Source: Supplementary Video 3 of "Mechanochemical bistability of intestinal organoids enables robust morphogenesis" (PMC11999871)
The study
The authors grow organoids from mouse small intestine. Each is a closed, one-cell-thick epithelium around a fluid-filled lumen, with crypt regions (where stem cells sit) and villus regions (differentiated cells). They combine a physical model with drug and mechanical perturbations to ask how lumen volume and actomyosin tension relate to crypt shape.

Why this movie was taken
It shows a day 4 organoid, already budded at the start, given prostaglandin E2 (PGE), which the authors use to change lumen volume. The video caption does not name the drug; the main text and methods indicate 0.5 µM PGE from 96 h. Cells express LifeAct-GFP, which labels filamentous actin. Signal is shown in false colour; the scale and the bright signal in the centre at the start are not explained. Left: single plane through the middle of the organoid. Right: maximum z projection. One stack every 3 min; printed clock 0 to 87 min. Probably light-sheet microscopy. Scale bar 50 µm.

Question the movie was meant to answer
What happens to the shape of the whole organoid and of its crypts during PGE treatment started after budding?

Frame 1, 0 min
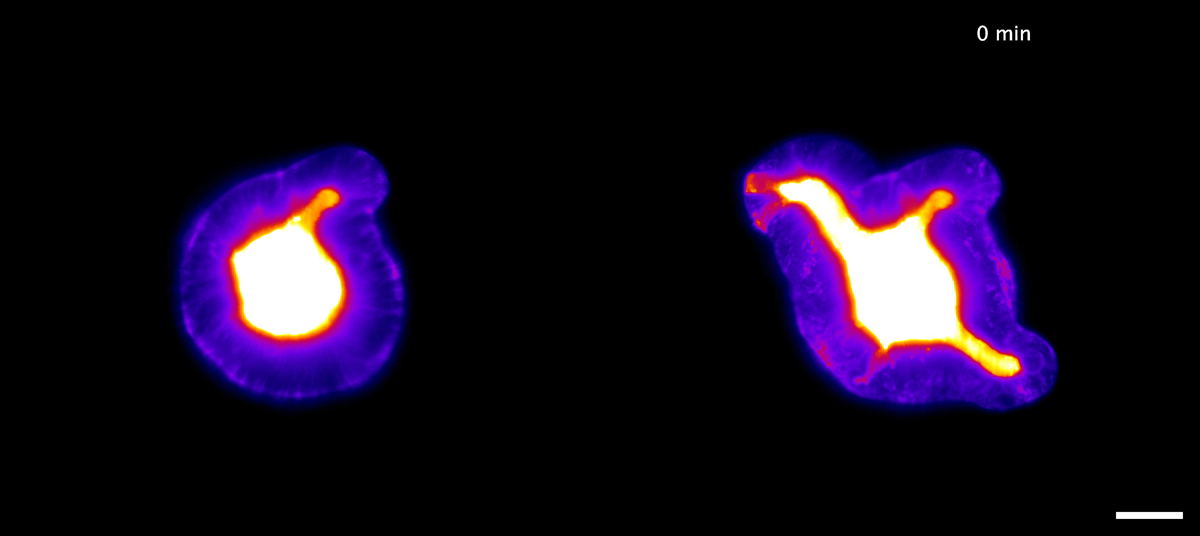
This organoid is a closed sheet of intestinal epithelium one cell thick, with apical surfaces facing a shared lumen and basal surfaces facing outward. Stem cells and Paneth cells normally occupy the crypts, and differentiated, mostly absorptive cells line the villus-like body. Its shape depends on a balance: luminal fluid pushes outward, while actomyosin sets tension at the apical and basal faces and helps the crypts hold their curvature. In intestinal epithelium, PGE2 typically acts through EP receptors to raise cAMP and open CFTR; chloride leaves, and sodium and water follow into the lumen. The experiment asks whether such inflation can reopen crypts that have already formed.

At the start the organoid is budded and little inflated. In the midplane, tall columnar cells, marked by radial LifeAct-GFP streaks along their lateral borders, form a wall roughly 40 µm thick around a lumen about 80 µm wide. One crypt joins the body through a constricted neck, its lumen a narrow channel; the projection reveals at least two more crypts. LifeAct also outlines the basal cortex. The saturated centre probably combines apical brush-border actin with GFP from shed cells in the lumen, so it cannot be read as apical tension.

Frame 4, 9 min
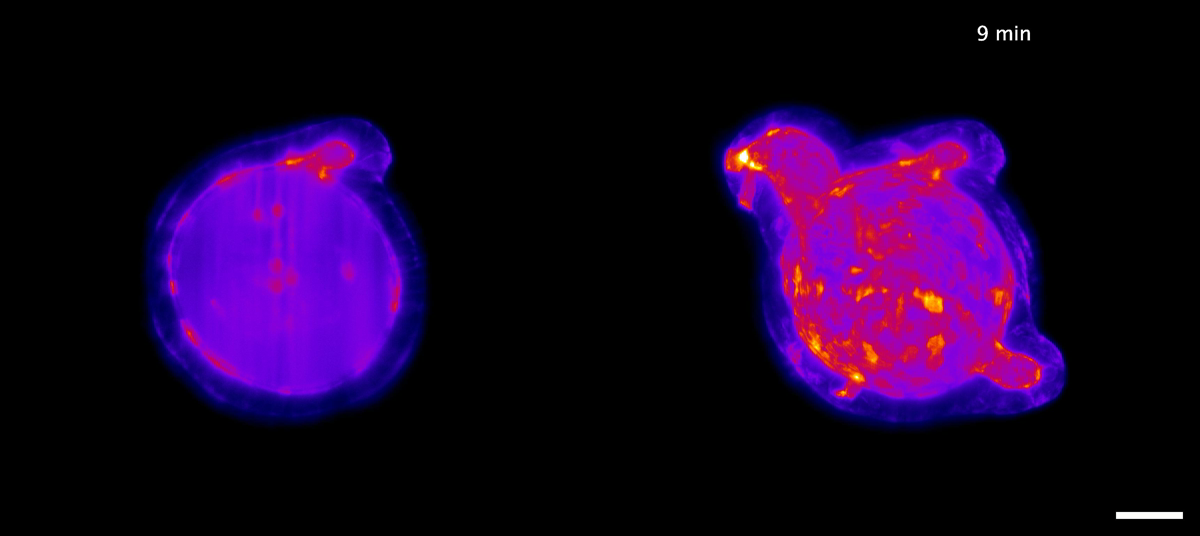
The organoid is inflating quickly, as expected if PGE2 drives fluid secretion into the lumen through cAMP and CFTR (not measured here). The midplane lumen widens from about 80 to 175 µm, mostly after 3 min; if roughly spherical, that is eight- to tenfold in volume. The outer diameter grows only by about a fifth. The villus-like cells make the room by flattening from columnar to shorter, broader shapes, thinning the wall from over 40 to under 20 µm, too fast for proliferation to matter.

LifeAct-GFP signal in the lumen falls in step with its expansion, which suggests soluble GFP being diluted and shows that much of the initial glare was luminal. The apical surface now appears as an uneven actin mosaic; bright patches may be actin-rich cells or adhering debris.

The crypts open unevenly. The upper large crypt, on the flank away from the midplane crypt, swells into a broad bulb whose cavity is continuous with the body through a wide mouth, while its tip keeps narrow channels. The midplane crypt keeps a narrow channel, its neck now drawn along the stretched body wall. All still protrude, probably because their thicker, curved epithelium resists being pulled open.

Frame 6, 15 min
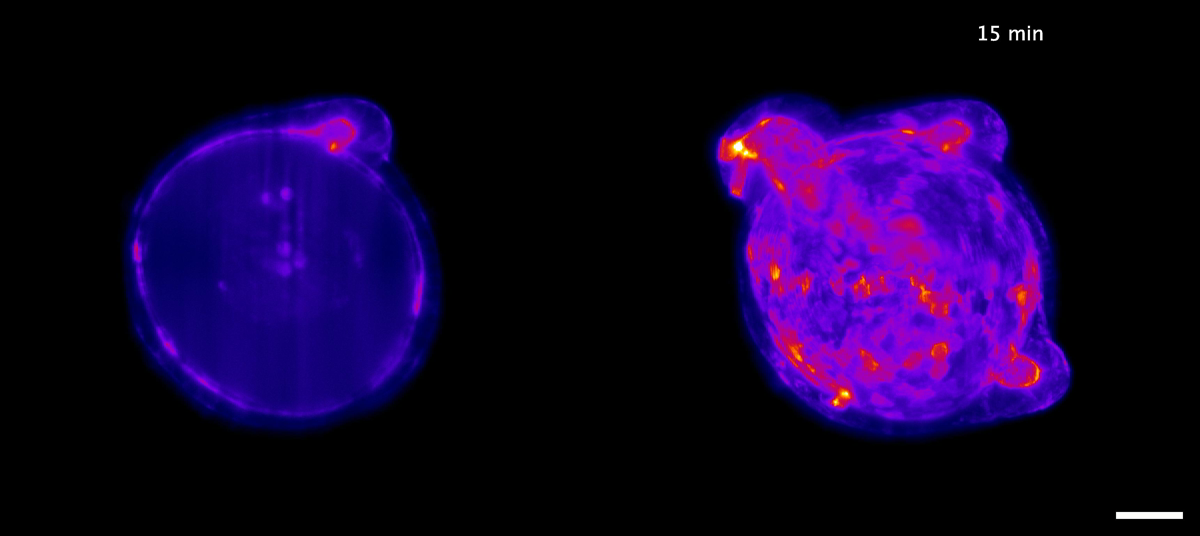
The organoid keeps inflating, and the villus-like epithelium keeps paying for it by thinning. The midplane lumen widens from about 175 to 205 µm, roughly 60% more volume if spherical. The diameter gain slows, but the whole projected outline still gains volume almost as fast as between 3 and 9 min, consistent with sustained secretion. The wall drops to about 15 µm, nearer 11 µm at its thinnest, as the same cells flatten and spread, roughly conserving tissue volume.

Luminal GFP falls about twofold, leaving shed, probably dead cells as discrete bodies. Dilution accounts for most of that, though the drop looks slightly steeper than the volume gain on this uncalibrated scale. The midplane crypt cavity stays much brighter than the body lumen, perhaps because its narrow neck limits mixing, although apical actin adds signal there.

Apical LifeAct becomes patchier and dimmer across the stretched body, partly because less luminal glare overlies it; this alone does not show lower tension. All three large crypts still protrude, but the body expands around their bases, making them relatively shorter, most of all the upper crypt, whose dilated base is starting to merge with the body.

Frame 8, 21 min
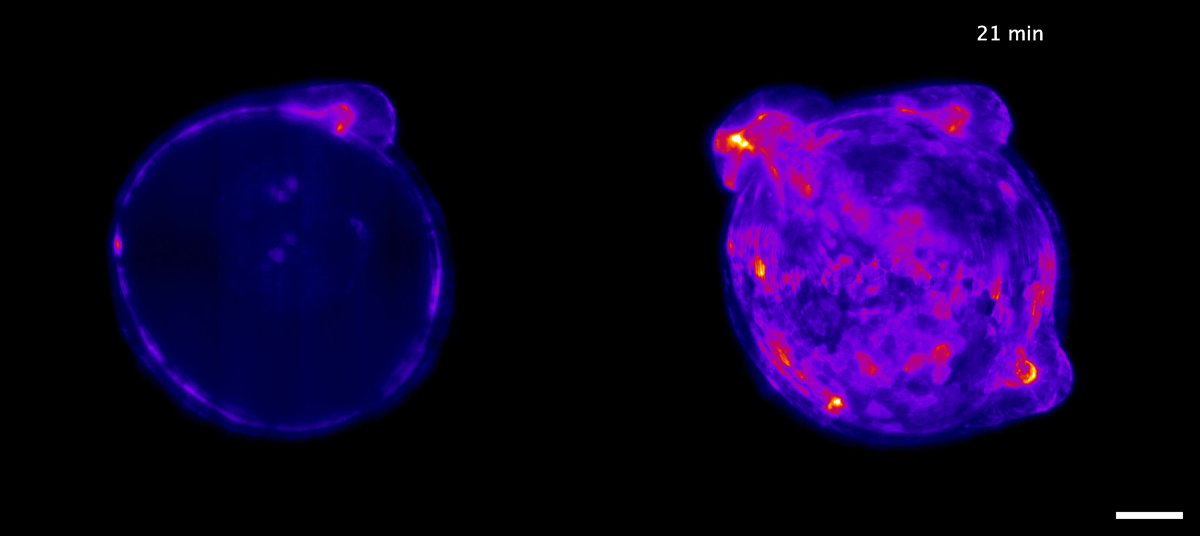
The organoid is still inflating, but a little more slowly. The midplane lumen widens from about 205 to 230 µm, roughly 40% more volume if spherical, and the projected outline gains about a tenth less volume per minute than before. Secretion may be easing, or the stretched wall may be resisting more or leaking. The body surface grows by about a quarter at the apical side while the wall thins to about 13 µm, 10 µm on the thinnest flank, as expected if the same cells keep flattening at constant tissue volume.

The crypts protrude less because the body is expanding out to meet them, but not equally. The upper large crypt loses most: the bulb at its base is now hard to tell from the body, and only its cap, with its narrow terminal channels, still stands out clearly. The lower crypt is becoming a shallow bulge. The midplane crypt hardly shortens; its thick epithelium and curved cap persist, but the neck end of its bright channel looks broader and the cavity signal weaker. This may mean the neck is starting to open and mix with the body lumen, although the shed cells change pattern too, so a shift of plane could look similar. LifeAct streaks fan out from the base of the upper crypt, probably cells stretched toward that stiffer region.

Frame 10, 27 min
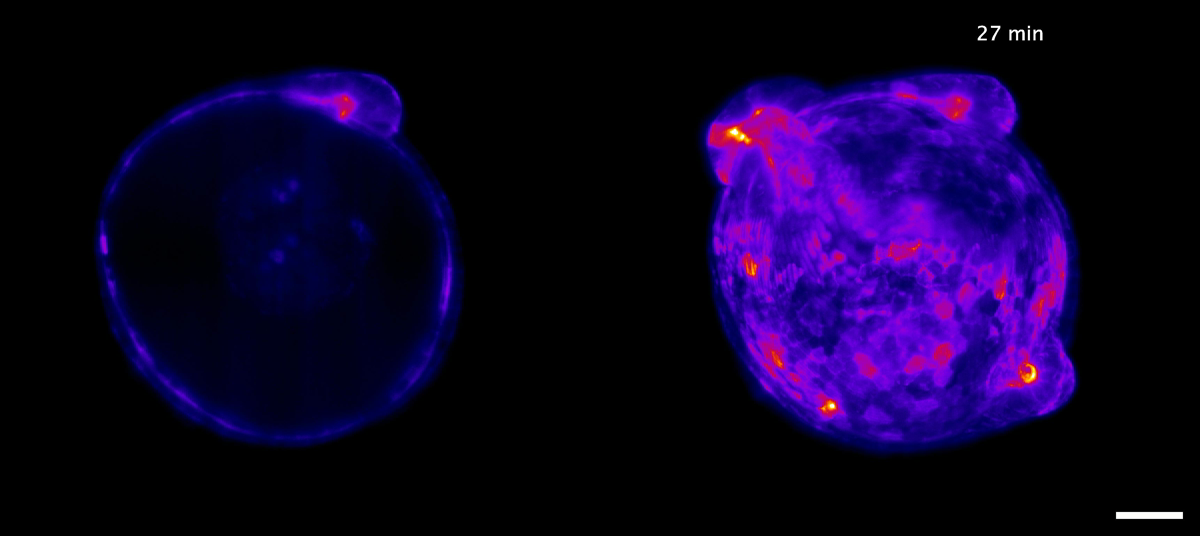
The organoid is still swelling, now more gently. The midplane lumen widens from about 230 to 247 µm, roughly a quarter more volume if spherical, and the projected outline gains volume slightly more slowly than in the previous interval. The villus-like cells continue to take the strain as a thin, stretched layer under about 15% more surface; the wall thins only slightly further, to about 12 µm, with one flank down to about 8 µm.

The midplane crypt, by contrast, is carried outward with the wall while keeping its width, thick cap and narrow bright cavity. My suggestion that its neck was opening is not strengthened: the cavity remains far brighter than the lumen. The lower crypt is further absorbed into the body's outline as the flanking wall advances past its base.

Luminal GFP dims by nearly half, more than this expansion alone would dilute it, so loss, bleaching or the display offset probably adds to dilution. The shed cells keep their spacing inside a faint rounded mass about 110 µm across that does not grow with the lumen. This mass is probably mucus or cell debris holding them together, with new fluid collecting around it.

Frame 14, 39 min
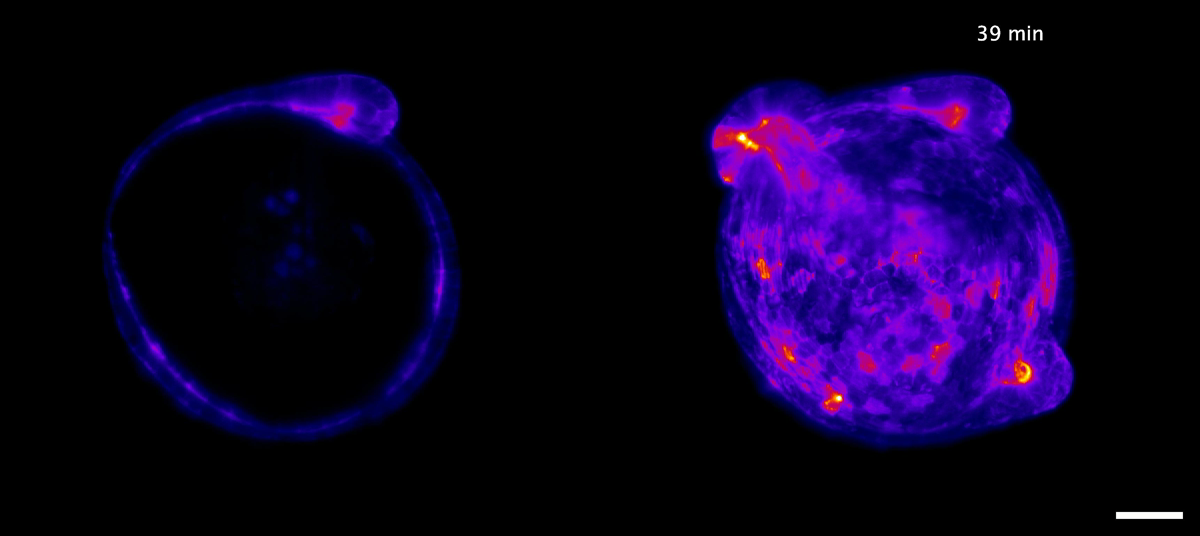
The organoid passes its peak size and deflates, so fluid now leaves faster than secretion replaces it. The midplane lumen first reaches about 254 µm at 30 min, then narrows to about 236 µm by 39 min, roughly 20% less volume if spherical. Most of the loss falls between 33 and 36 min. The projected outline shrinks with it, and actin-rich patches on the projected body wall move inward, which supports real shrinkage over a change of plane.

The villus-like cells partly regain height as stretch is released: much of the wall thickens to about 15 µm, and its apical and basal actin layers separate. This is probably elastic recoil, perhaps with actomyosin contraction. One flank instead bulges slightly outward, becomes very thin by 33 min and stays thin as it retracts. A plane shift at 33 min, when the shed cells also change pattern, may exaggerate how abrupt the thinning looks. The flank may be a leaking weak point, but no gap or escaping material is visible; reduced secretion or reabsorption could also contribute.

The crypts persist through peak inflation. The midplane crypt keeps its thick cap and bright cavity, and the lower one stands out slightly more as the body recedes. The upper crypt remains largely merged with the body at its base.

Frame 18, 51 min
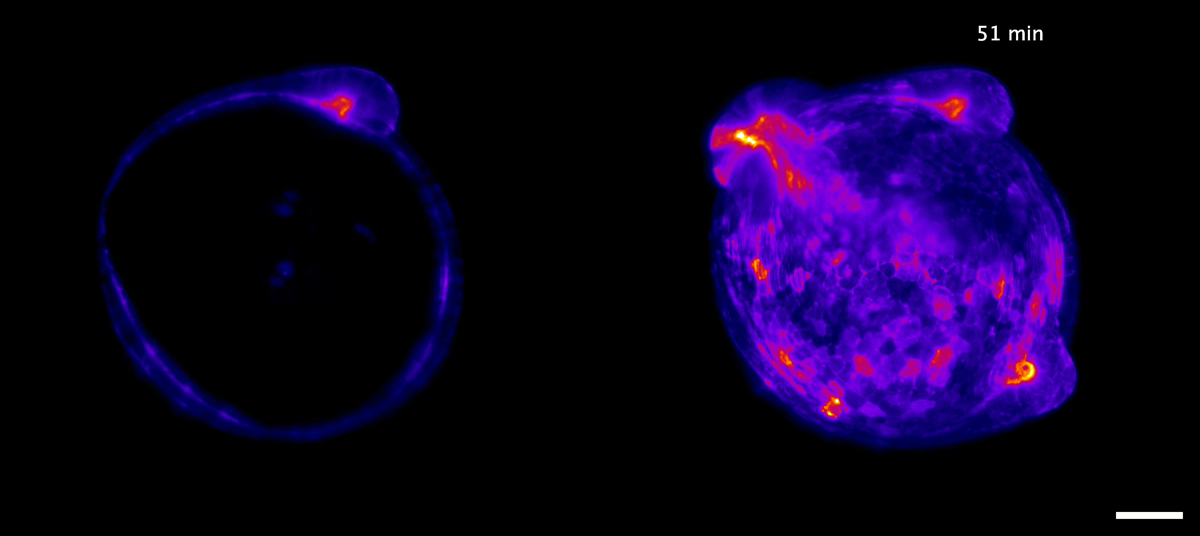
The organoid stops deflating at about 39 to 42 min and then slowly refills, so fluid entry again slightly exceeds loss. Its projected outline reaches a minimum at about 42 min and widens steadily from 45 min, although the thinnest flank hardly moves until about 48 min. The midplane lumen widens by only a few percent, from about 236 to 246 µm, perhaps 10 to 15% more volume if spherical and still below its peak. Recovery argues against a persistent large rupture: any earlier leak was probably brief or resealed, with PGE2-driven secretion continuing, though a temporary dip in secretion would also fit. The very thin flank rounds out without a visible gap, while villus-like cells elsewhere keep much of their regained height.

The midplane crypt rides gently outward, keeping its thick cap. Its cavity looks brighter and more compact, but the changing cell outlines around it suggest a shifted plane, so this need not mean actin contraction. The other crypts also persist. In the projection, sharper polygonal cell borders across the body suggest that much of the apical actin mosaic reflects differences between neighbouring cells rather than debris.

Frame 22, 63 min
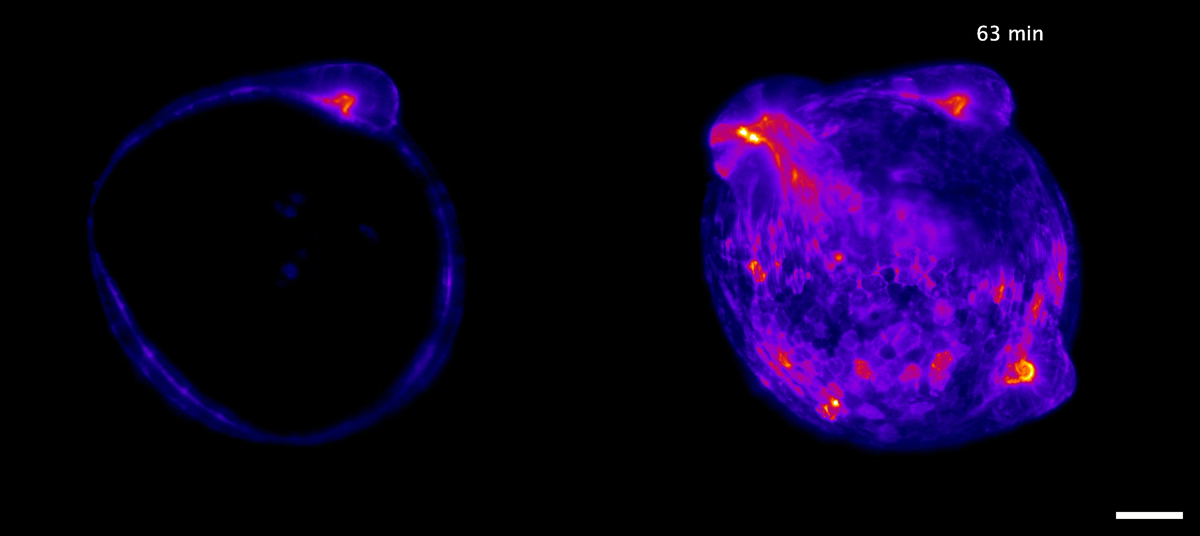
The organoid refills to its earlier peak, or slightly past it, by 60 min, then starts to shrink again. Its midplane lumen widens from about 246 to 258 µm by 60 min, roughly 15% more volume if spherical, and falls back to about 253 µm by 63 min. The thinnest flank moves outward most, by about 8 µm over the interval, as expected where thin epithelium resists pressure least. Between 60 and 63 min, actin-rich patches near that flank and both upper crypts shift a few micrometres inward while the lower crypt barely moves, and the projected outline contracts as well, favouring slight deflation over drift.

This resembles the earlier bulge and retraction. Its recurrence makes a fill-and-release cycle more plausible, with pressure briefly opening the epithelial barrier before it reseals. One small retraction cannot prove that; no gap is visible, and fluctuating secretion or contraction remain possible.

The crypts survive this second stretch, but to different degrees. The midplane and lower crypts keep thick caps and bright, compact cavities. The upper crypt protrudes least so far, its base spread into the body and only its cap standing out. LifeAct streaks below it still run toward its base, probably marking strained cells beside stiffer tissue.

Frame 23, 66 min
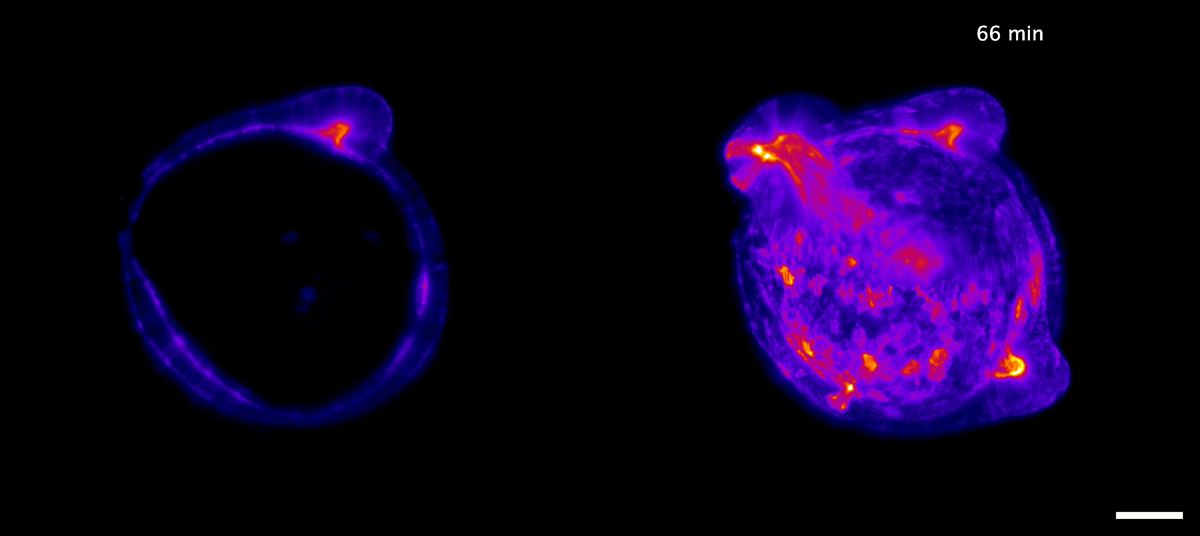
The organoid suddenly collapses, losing luminal fluid faster than it ever gained it. The midplane lumen shrinks from about 253 to 207 µm in 3 min, over 40% of its volume if spherical, and roughly three times the earlier filling rate. Altered secretion or reabsorption would struggle to work that fast, so a leak is now the likelier explanation. The thinnest flank fits as the site: its wall now ends in abrupt steps around a thin, discontinuous-looking stretch, its projected edge is ragged, and a few faint actin-positive specks lie just outside it. No outflow is visible, so rupture remains an inference. It has a precedent in the same study: in another PGE2-treated organoid, labelled for myosin, an open gap appears in the thinned wall as the lumen shrinks.

The villus-like cells shorten laterally and regain height, the opposite wall thickening from about 16 to 24 µm. Apical actin patches crowd together and brighten, as expected when the same actin covers less area. Stored elastic and actomyosin tension probably drives this recoil and expels the fluid.

The crypts move inward less than the flanking wall and so stand out again, keeping their thick caps. The lower crypt regains part of its height, and the upper one begins to separate from the body at its base, so their flattening was at least partly reversible.

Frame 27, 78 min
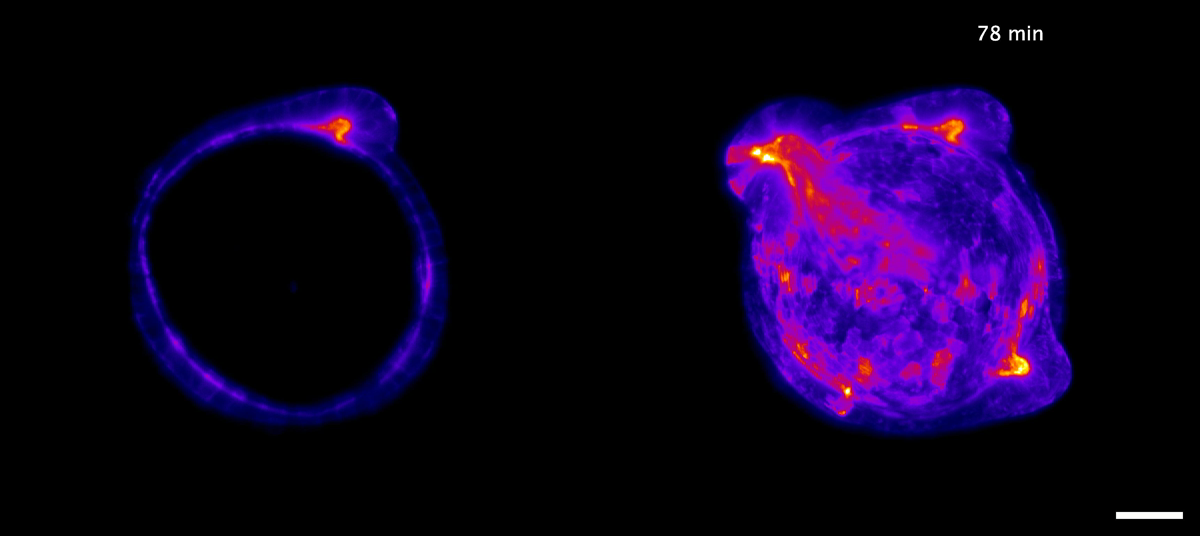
The organoid finishes its collapse, seals and starts to refill. By 69 min the midplane lumen has fallen from about 207 to 180 µm, for a total loss since 63 min of over 60% of its volume if spherical. It barely grows at first, then widens to about 205 µm by 78 min, with the filling rate rising over the interval. PGE2-driven secretion therefore probably continues, and the barrier again holds fluid, perhaps better as it seals.

The thin flank strengthens the leak hypothesis. At 69 min its outer edge is frayed while the inner actin layer has drawn together. By 75 to 78 min a continuous wall, over 10 µm thick, bridges it. Recoil probably pushed the edges together, perhaps helped by actomyosin contraction; no clear actin ring appears. Most shed bodies leave the midplane by 69 min, and the faint remnants lie nearer that flank, consistent with outflow, though drift out of plane could also explain it.

The crypts move in and out with the body but keep thick caps and bright cavities, still protruding during refilling. The upper crypt has a distinct channel at its base again, though it stands out less than at the start. In the lower wall, the bright actin spot left by a small narrow pocket draws out into a short channel again as the epithelium thickens, so the pocket was compressed rather than lost.

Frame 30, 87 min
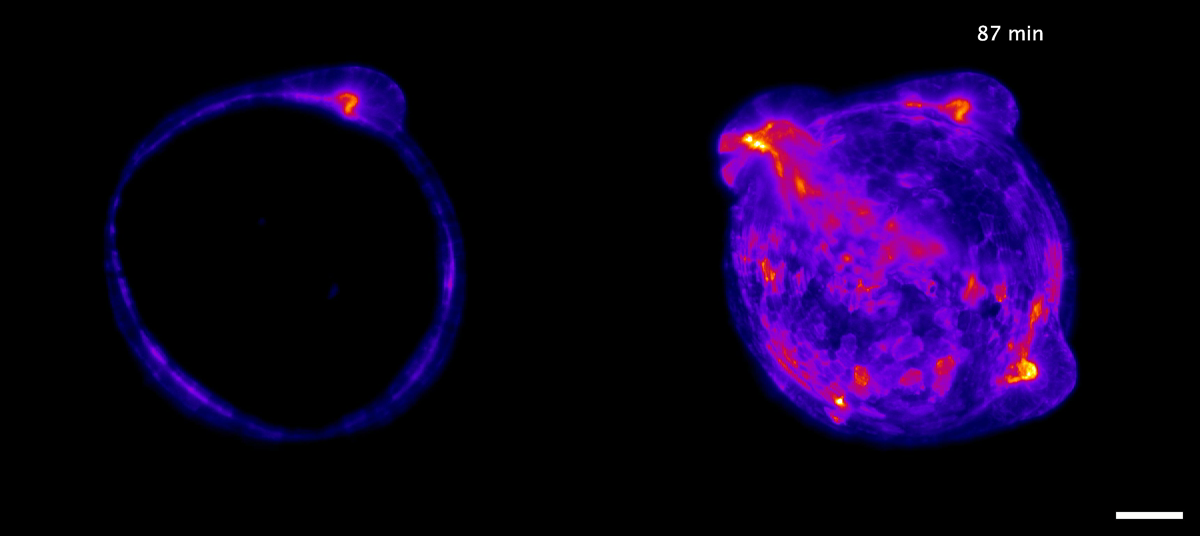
The organoid is refilling somewhat faster than it did just after the collapse. The midplane lumen widens from about 205 to 225 µm by 84 min, then appears to jump to about 244 µm at 87 min. Part of that jump is probably a change of plane, because the projected outline grows only at its previous pace. Judged by that outline, net filling is about one and a half times the rate from 69 to 78 min, and below the rates early in PGE2 treatment. Secretion therefore probably never failed; a residual leak may have finished closing, though rising secretion would look the same. The villus-like cells flatten again, and the previously ragged flank moves out most and is again thinnest, but holds without a visible gap. Two shed bodies come back into the midplane at 87 min, so not all of the shed material was expelled in the collapse.

The midplane crypt rides outward with its thick cap and bright, narrow cavity intact. The lower crypt shortens as the body expands around its base, and the base of the upper crypt spreads into the body again while its cap persists. The organoid ends close to, but still below, its earlier peak sizes. Repeated inflation has rounded the body without erasing any large crypt, at least over 87 min.

